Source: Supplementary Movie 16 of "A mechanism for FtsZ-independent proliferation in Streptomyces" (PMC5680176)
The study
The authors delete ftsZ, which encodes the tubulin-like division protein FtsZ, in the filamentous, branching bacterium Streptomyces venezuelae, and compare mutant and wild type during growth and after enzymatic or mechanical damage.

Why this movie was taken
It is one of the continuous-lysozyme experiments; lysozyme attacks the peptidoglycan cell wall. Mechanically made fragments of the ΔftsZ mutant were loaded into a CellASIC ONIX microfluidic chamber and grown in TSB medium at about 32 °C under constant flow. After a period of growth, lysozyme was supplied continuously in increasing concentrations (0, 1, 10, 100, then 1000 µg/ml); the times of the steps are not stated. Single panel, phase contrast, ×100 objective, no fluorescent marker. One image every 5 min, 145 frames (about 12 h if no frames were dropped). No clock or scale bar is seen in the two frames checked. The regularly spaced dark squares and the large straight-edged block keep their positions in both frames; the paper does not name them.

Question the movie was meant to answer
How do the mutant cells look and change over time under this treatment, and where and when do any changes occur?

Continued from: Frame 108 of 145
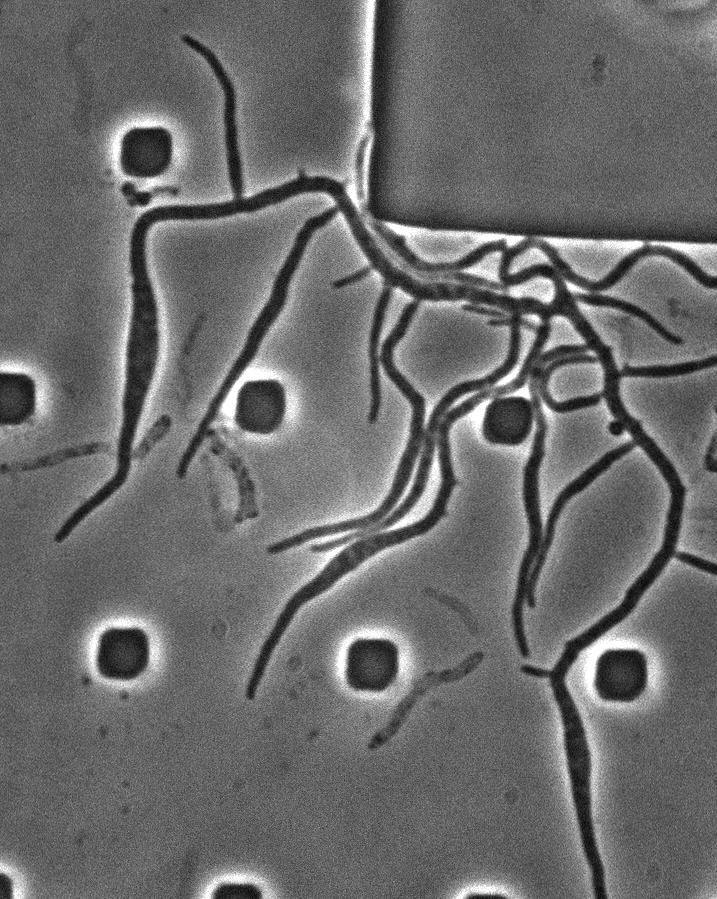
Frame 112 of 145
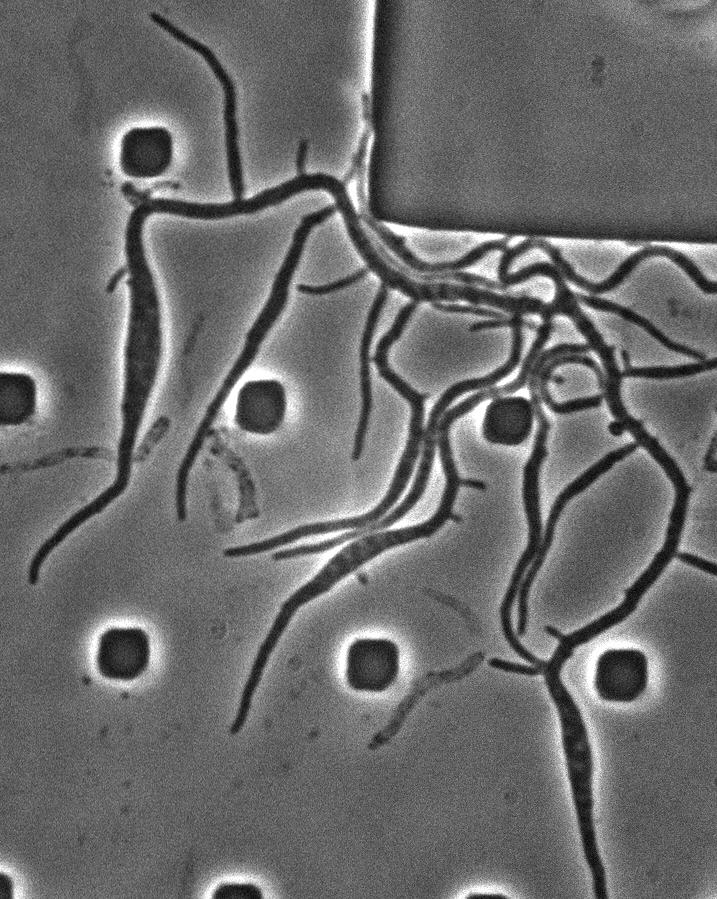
Swelling and normal polar growth continue together, and the stressed wall itself now starts branches. Over about 20 minutes the leftward swelling broadens further and the downward one slightly, while slim tips keep advancing beyond them and the leftward tip curves again. A bud appears on the upstream shoulder of the leftward swelling and quickly becomes a short branch; late in the interval a smaller nub appears beside the fourth hypha's swollen stretch. If that nub is attached, even yielding wall can still organise a pole. The swellings are therefore living, pressurised cytoplasm, not dying segments, whether lysozyme weakening or misplaced wall synthesis causes them.

The earlier bumps on the leftward and fourth hyphae lengthen into slim branches, and another bud forms where the downward hypha nears the post. Poles are probably maturing throughout the older wall; whether stress promotes this is unclear.

The compact fragment by the upper post abruptly loses its dark contents as the bending hypha presses near it, suggesting drainage, though displacement could contribute. No growing hypha bursts.

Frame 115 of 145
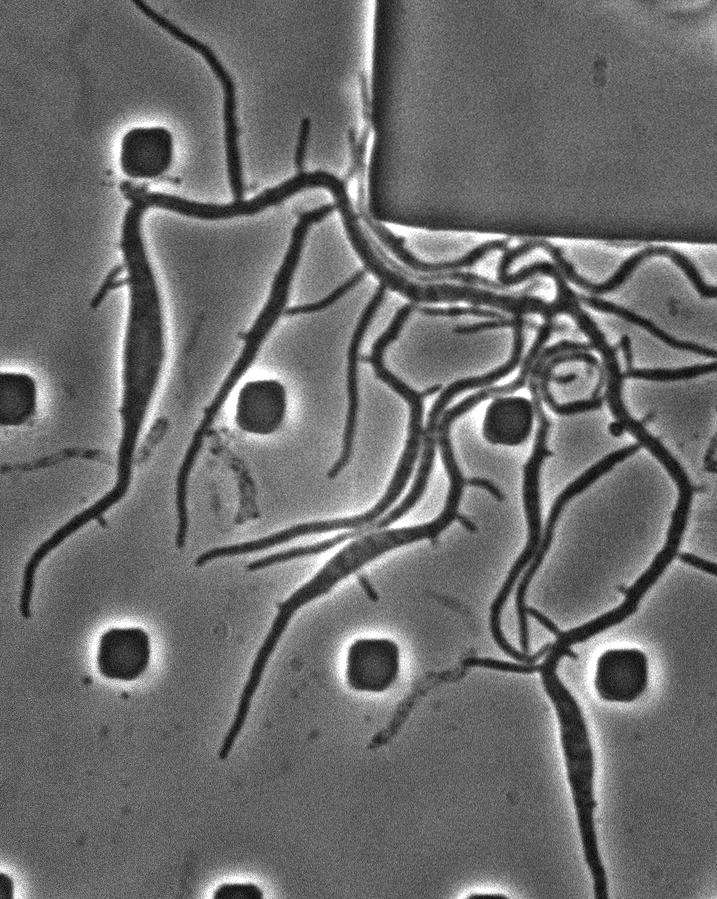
The mycelium is setting up new poles across much of its wall, including the swollen stretches. The nub beside the fourth hypha's swelling lengthens steadily over these 15 minutes into a branch that joins the widened wall, which settles my doubt about its attachment. That yielding segment therefore still has the turgor and wall-building machinery for polar growth.

Small bumps also appear on the downstream shoulder of this swelling, on the slim hypha ahead of the leftward swelling, and along the block-side and downward hyphae. Some lie in wall much younger than earlier branch sites. Stress may be scattering polar material or promoting new poles, although delayed maturation in a larger mycelium could also explain the number.

The leftward and fourth tips advance at a similar pace and the leftward one turns again, while the swellings widen only slightly. By the round body, the curled-back branch has closed into a ring, inside which a short process lengthens. Another side branch reaches the faded kinked fragment. No hypha bursts or drains, so wall synthesis still keeps up with any damage.

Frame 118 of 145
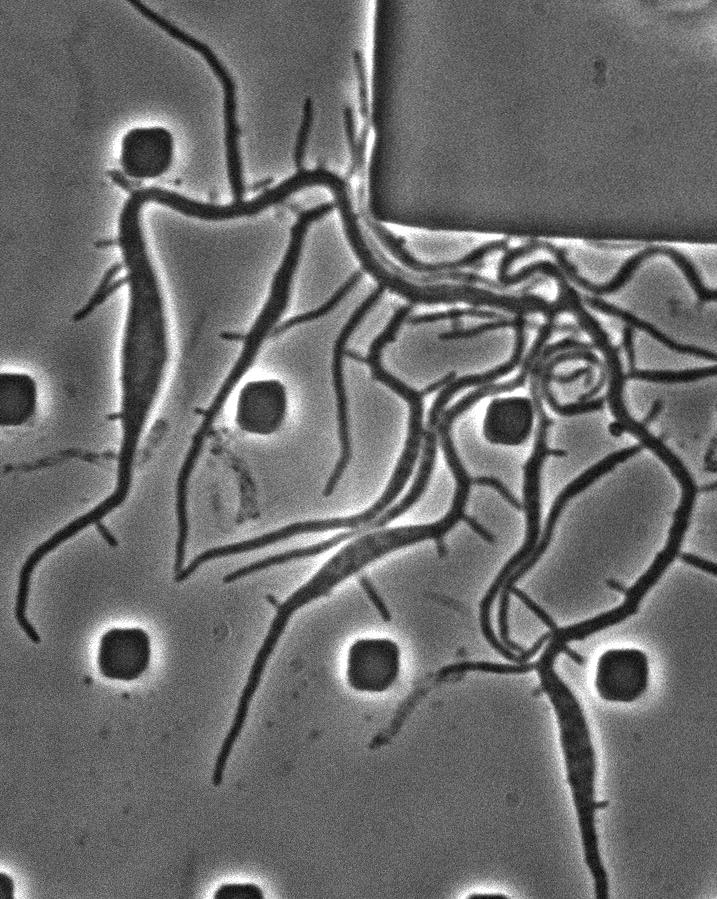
The mycelium is now branching along much of its length: most of the small bumps seen earlier prove to be working poles. Over about 15 minutes, those on the leftward and block-side hyphae, the downward hypha and around the fourth hypha's swelling lengthen into short, slim branches, and new ones appear on both flanks of swollen wall. Because these sites span old, young and widened wall, a general stimulus is more likely than simple ageing of branch sites. In other work, high activity of the kinase AfsK breaks up the tip's DivIVA complex and produces multiple new branches (PMC13432765); wall stress may be doing something similar, but without a DivIVA marker that remains a guess.

The leading tips keep advancing, the leftward one kinking again, so the new poles have not visibly starved the old ones. The leftward swelling now widens faster, by about a fifth at its middle to over three times the original hypha width, while the others barely change: one weak segment is pulling ahead. The new branches are much slimmer than their parents, so polar synthesis still builds narrow tubes.

A bundled branch and a descending branch meet tip to tip, which does not itself show fusion. No hypha bursts or drains.

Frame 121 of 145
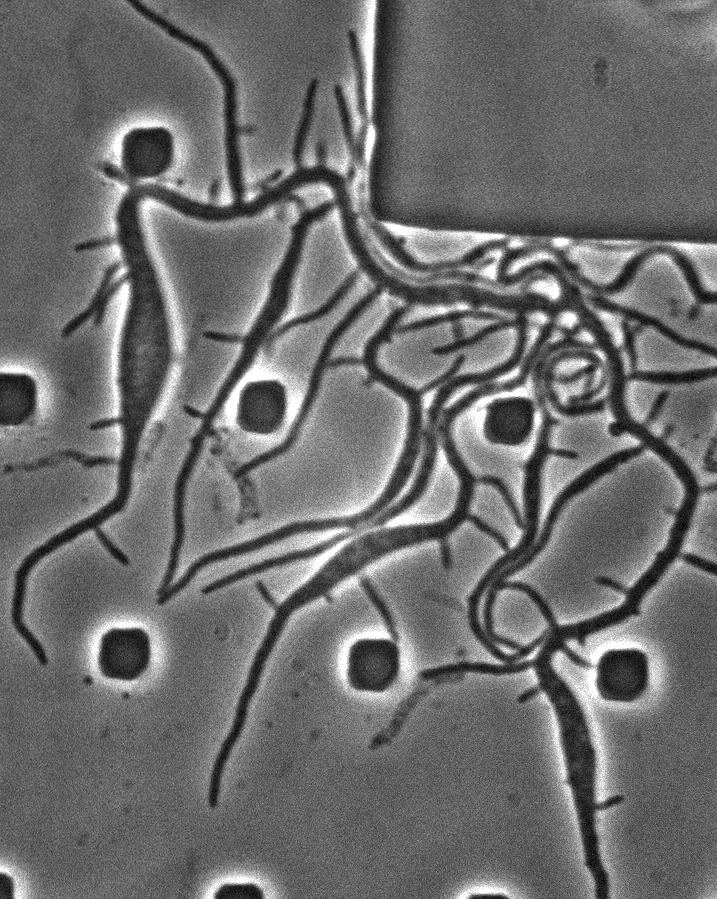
The mycelium is now being reshaped by its own crowded growth, while the weakened wall keeps yielding. Over these 15 minutes a slim branch hanging between the posts swings sideways against the nearer one, nearly all of it in the first 5 minutes, then holds. A side branch from the neighbouring hypha presses on its shaft, so it was probably pushed until a contact slipped, though flow could have helped. The branch stays dark and intact, and its tip, now at the pale remains of the stout fragment, advances only slightly.

The two branches that met tip to tip extend onward together, so contact did not stop either pole. Beside the lower post, a crossing branch bows into an open loop, probably buckled by continued extension.

The leftward swelling widens again, yet the leftward and fourth tips advance steadily. New buds lengthen on the upward hypha and the shoulders of the fourth and downward swellings, so yielding wall continues to organise poles. No hypha bursts or drains, so any lysozyme damage is still being compensated.

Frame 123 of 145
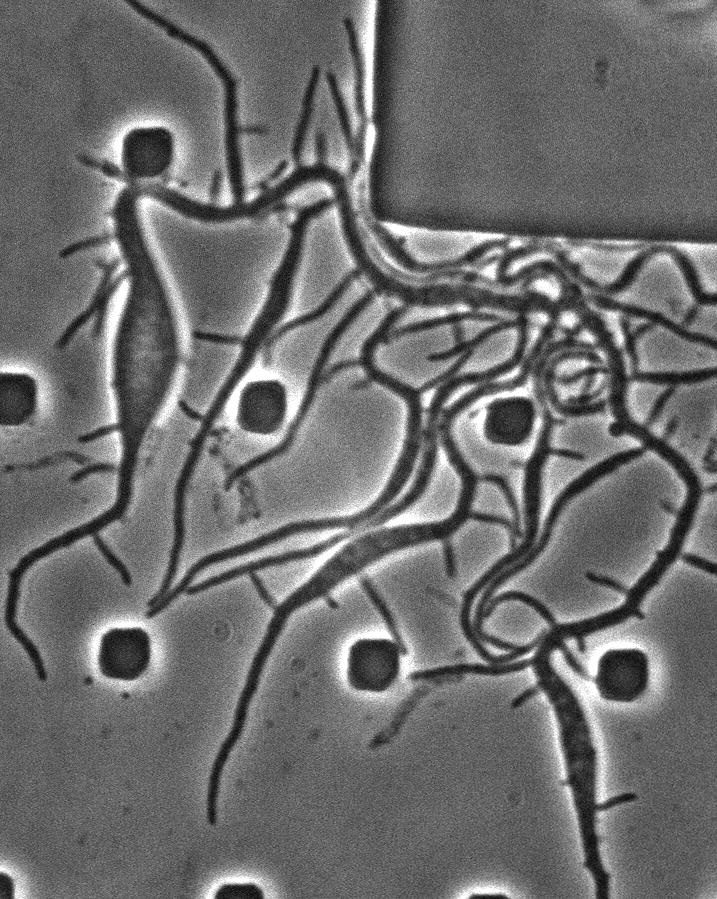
The stressed wall is now yielding fastest at one place, the leftward hypha's swelling. Over these 10 minutes it widens by about a quarter, to between four and five times the hypha's original width, in both 5-minute steps and mostly in its middle, while the fourth and downward swellings barely change. A wider tube carries more wall tension at the same turgor, so a segment that has already ballooned should stretch more easily. This could explain why the widest one is pulling ahead, perhaps helped by lysozyme thinning the wall.

Its centre also looks paler and mottled. Diluted or rearranged cytoplasm could cause this, though phase contrast can lighten a wide cell. The segment still holds together, and its side branches keep lengthening, so it remains pressurised and alive.

Elsewhere polar growth continues unabated: the leftward and fourth tips advance by similar amounts, and a bundled branch slides up beside the descending one. A short branch from the fourth swelling now reaches that bundled branch. No hypha bursts or drains.

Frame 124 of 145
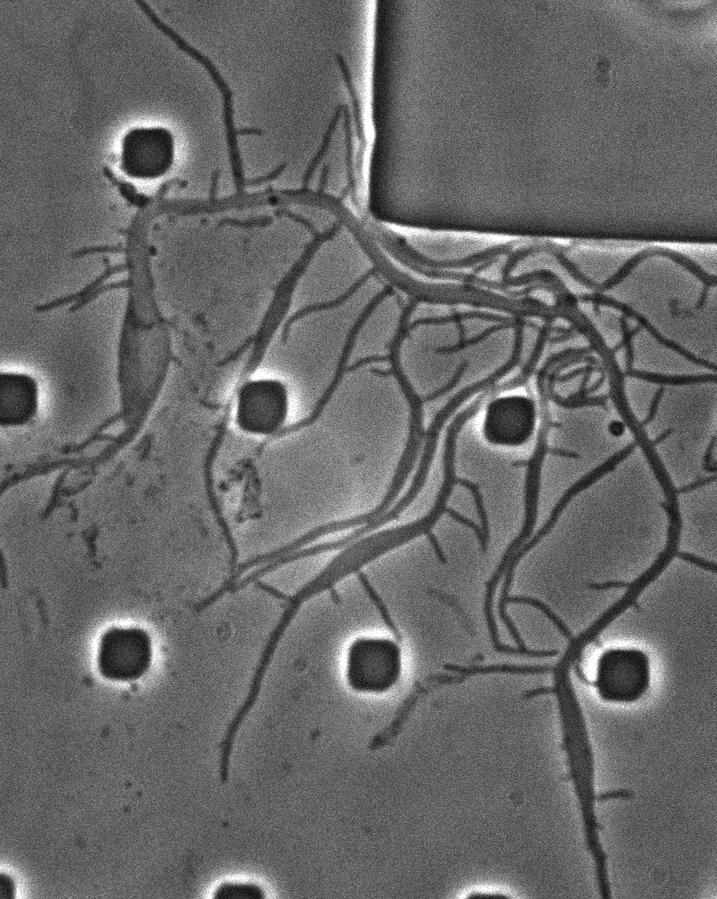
The mycelium has burst at its weakest point, and the loss of turgor reaches far beyond the breach. Within one 5-minute step, the leftward swelling, the widest segment, empties to a pale shell with a sharp line across it, probably a torn or folded wall edge. Granular material, probably spilled cytoplasm, lies beside it, and the hypha beyond swings sideways.

The trunk and the block-side hypha turn grey. The fourth and downward swellings narrow, the fourth tip is pulled back by three to four hypha-widths, and bowed hyphae straighten, one pulling clear of the round body. Elastic walls shorten like this when pressure drops, so the filaments were probably one connected compartment, as expected without FtsZ cross-walls. Lysozyme thinning the overstretched wall is the likely trigger.

Most walls keep their tubular outlines, so this is rupture and draining rather than complete digestion. Many slim branches and the upward hypha remain darker, so they may retain cytoplasm; whether any are sealed and alive is unclear.

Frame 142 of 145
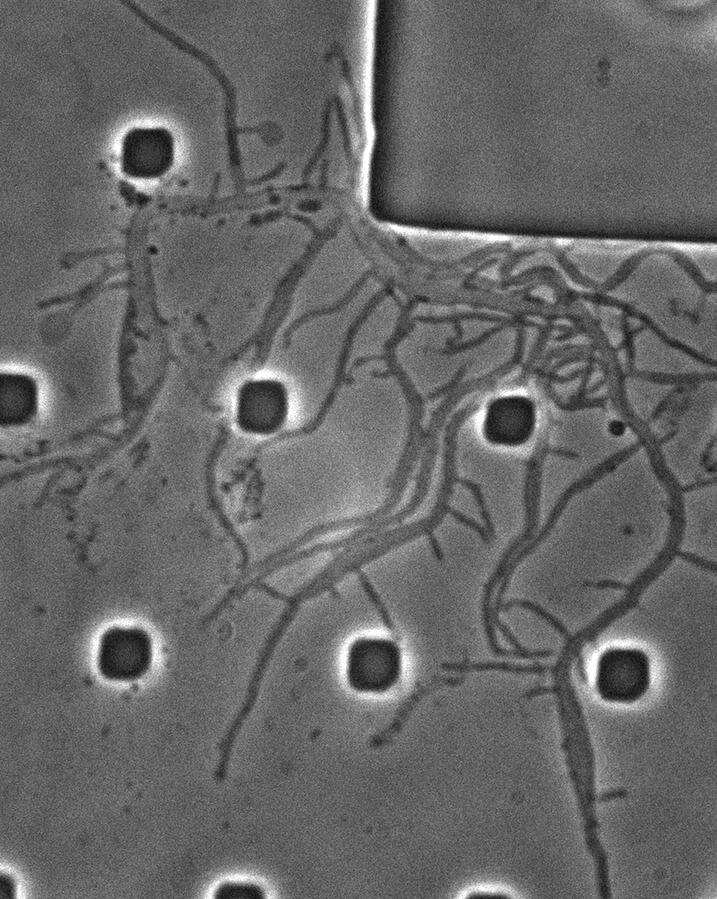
The mycelium has stopped growing and its remains have faded, with no sign of recovery over these 90 minutes. The leading tips still in view no longer advance, and no new branch lengthens into a hypha. Most of the contrast goes in the first 20 to 40 minutes and little changes later; the trunk and block-side hypha become faintest, while thinner branches fade less. Continued leakage and lysozyme digestion of walls with no synthesis to replace them would both do this, and the levelling off suggests that much wall material remains.

A few side-branch ends push out round bodies, all within about 5 to 15 minutes of the burst: a small dark one and then a larger pale one on branches of the burst hypha, and one on the upward hypha, which fills out by about 30 minutes and then stays nearly constant. The large pale one later hangs from its branch by a narrow neck. These are probably membrane-bound cytoplasm escaping where the wall opened. Inflation after the main burst suggests that some branches kept contents and pressure, perhaps behind plugs or membrane seals that do not need FtsZ. They could still be inert lysis blebs, since none visibly grows or divides.

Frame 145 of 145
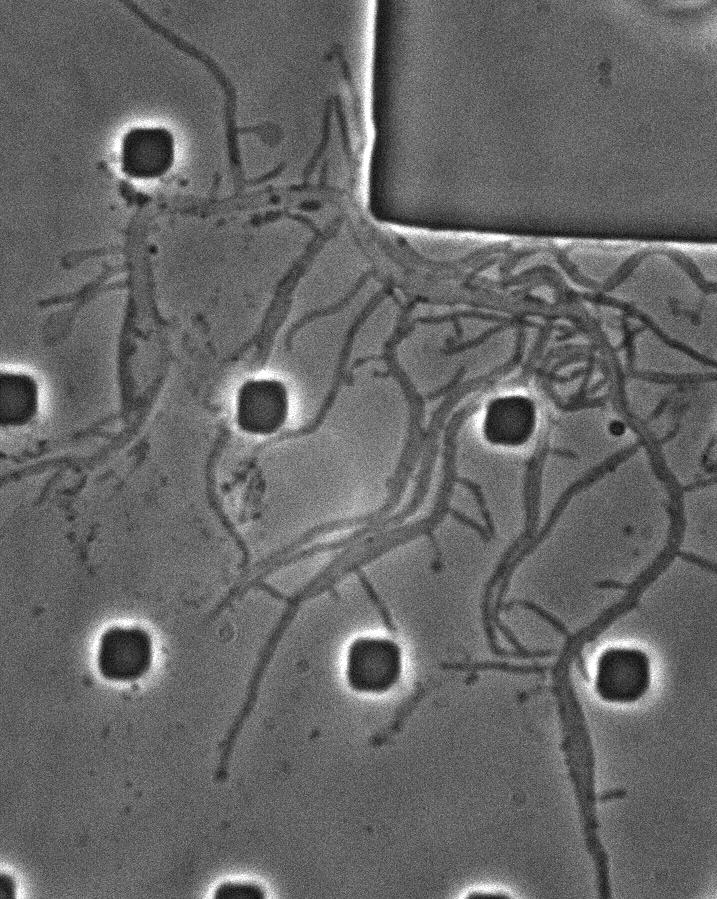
The dead mycelium is still coming apart, and two small branches only now give up their contents. A short side branch on the fourth hypha keeps its rod shape until the last 5-minute step, then thins and carries a small, dark, round body at its end. Cytoplasm probably squeezed out through a weakened tip as the membrane rounded up. In the same step a stub near the lower post does likewise, fading to leave a dark dot beyond its end. Together they support the idea that some branches held contents, and perhaps pressure, for more than 100 minutes after the main rupture.

The pale body beside the burst hypha is still there, attached by its neck and drawn into a teardrop; it neither grows nor divides, so it is more likely a lysis bleb than a surviving wall-deficient cell, though its fate is open. Thicker hyphae keep their outlines, so digestion is still incomplete, and no tip advances. The original round body remains dense and unchanged, so it is probably inert. Any recovery would have to come after this movie.

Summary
A ΔftsZ hypha grows by adding wall at its tips and starting new poles along older wall, while turgor strains the wall that lysozyme cuts. One fragment supplied nearly all the growth. After a lag it formed two lobes from a swollen end by about 3 h, grew from several poles by 4.5 h, and branched profusely from about 6.5 h. Other fragments never regrew. From about 4.8 h the stout and long ones and empty ghosts faded together; the stout one faded faster from about 7.3 h, and the compact one lost its dark contents near 9.2 h.

At about 8 h three leading tips tapered together, leaving wider stretches behind them. These kept swelling while slim tips advanced, the leftward one to over twice its original width by 9 h and more than four times by 10.2 h. From about 9.25 h numerous branches appeared across old, young and swollen wall. At 10 h 15 min the widest swelling burst within one 5-minute step. Connected hyphae paled, narrowed or recoiled, as expected of a shared compartment losing turgor. Growth stopped, walls faded mostly within 40 minutes, and a few branch ends released round bodies. No recovery was seen.

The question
This movie answers it partly. It clearly shows where and when the mutant changes: idle fragments and ghosts fading from about frame 59, normal polar growth and branching to about frame 94, tapered tips and widening just behind them from frames 94–98, progressive swelling (104, 118, 123), rupture of the leftward swelling at frame 124, then fading and occasional extruded bodies (126, 145). Wall weakening is therefore local at first, but one breach depressurises much of the mycelium.

The study's companion movies help. In a wild-type example (Movie 14) hyphae also swell, but a swollen end drains up to a sharp boundary while the rest stays dark, as a cross-wall would allow. In a second mutant example (Movie 17) long connected stretches pale together and branch ends release round bodies. Swelling is thus not special to the mutant; the far-reaching loss of turgor may be.

The movie does not show which lysozyme dose caused each step, because the switch times are not stated and there is no untreated comparison. Nor does it show whether any branch or released body survived; none visibly grew or divided.

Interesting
First, three distant hyphae swelled together just behind their tips, soon after an idle fragment began to fade faster, while later wall stayed slim. Young wall may be especially lysozyme-sensitive when a dose arrives, with tips then adapting. The timing is clear; the cause is only moderately likely. Pulse-labelling new wall with a fluorescent D-amino acid before a timed lysozyme step, with a medium-switch control, would test it.

Second, branches arose widely before the burst, even from swollen wall. Stress may break up polar complexes, as AfsK overactivity does (PMC13432765), though delayed maturation of clusters left by the tip (PMC3297577) remains possible. I am confident of the branching, unsure of stress as its cause. DivIVA-fluorescent-protein imaging with and without lysozyme would help.

Third, some slim branches stayed dark after the rupture; a few extruded round bodies within 15 minutes, and two more only in the last frame. FtsZ-independent cross-membranes can block protein exchange in *S. coelicolor* hyphae (PMC4909990) and might have isolated them; slow leakage could look similar. My confidence is low. Membrane dye, cytoplasmic GFP with photobleaching across branch bases, and lysozyme washout would test sealing and survival.

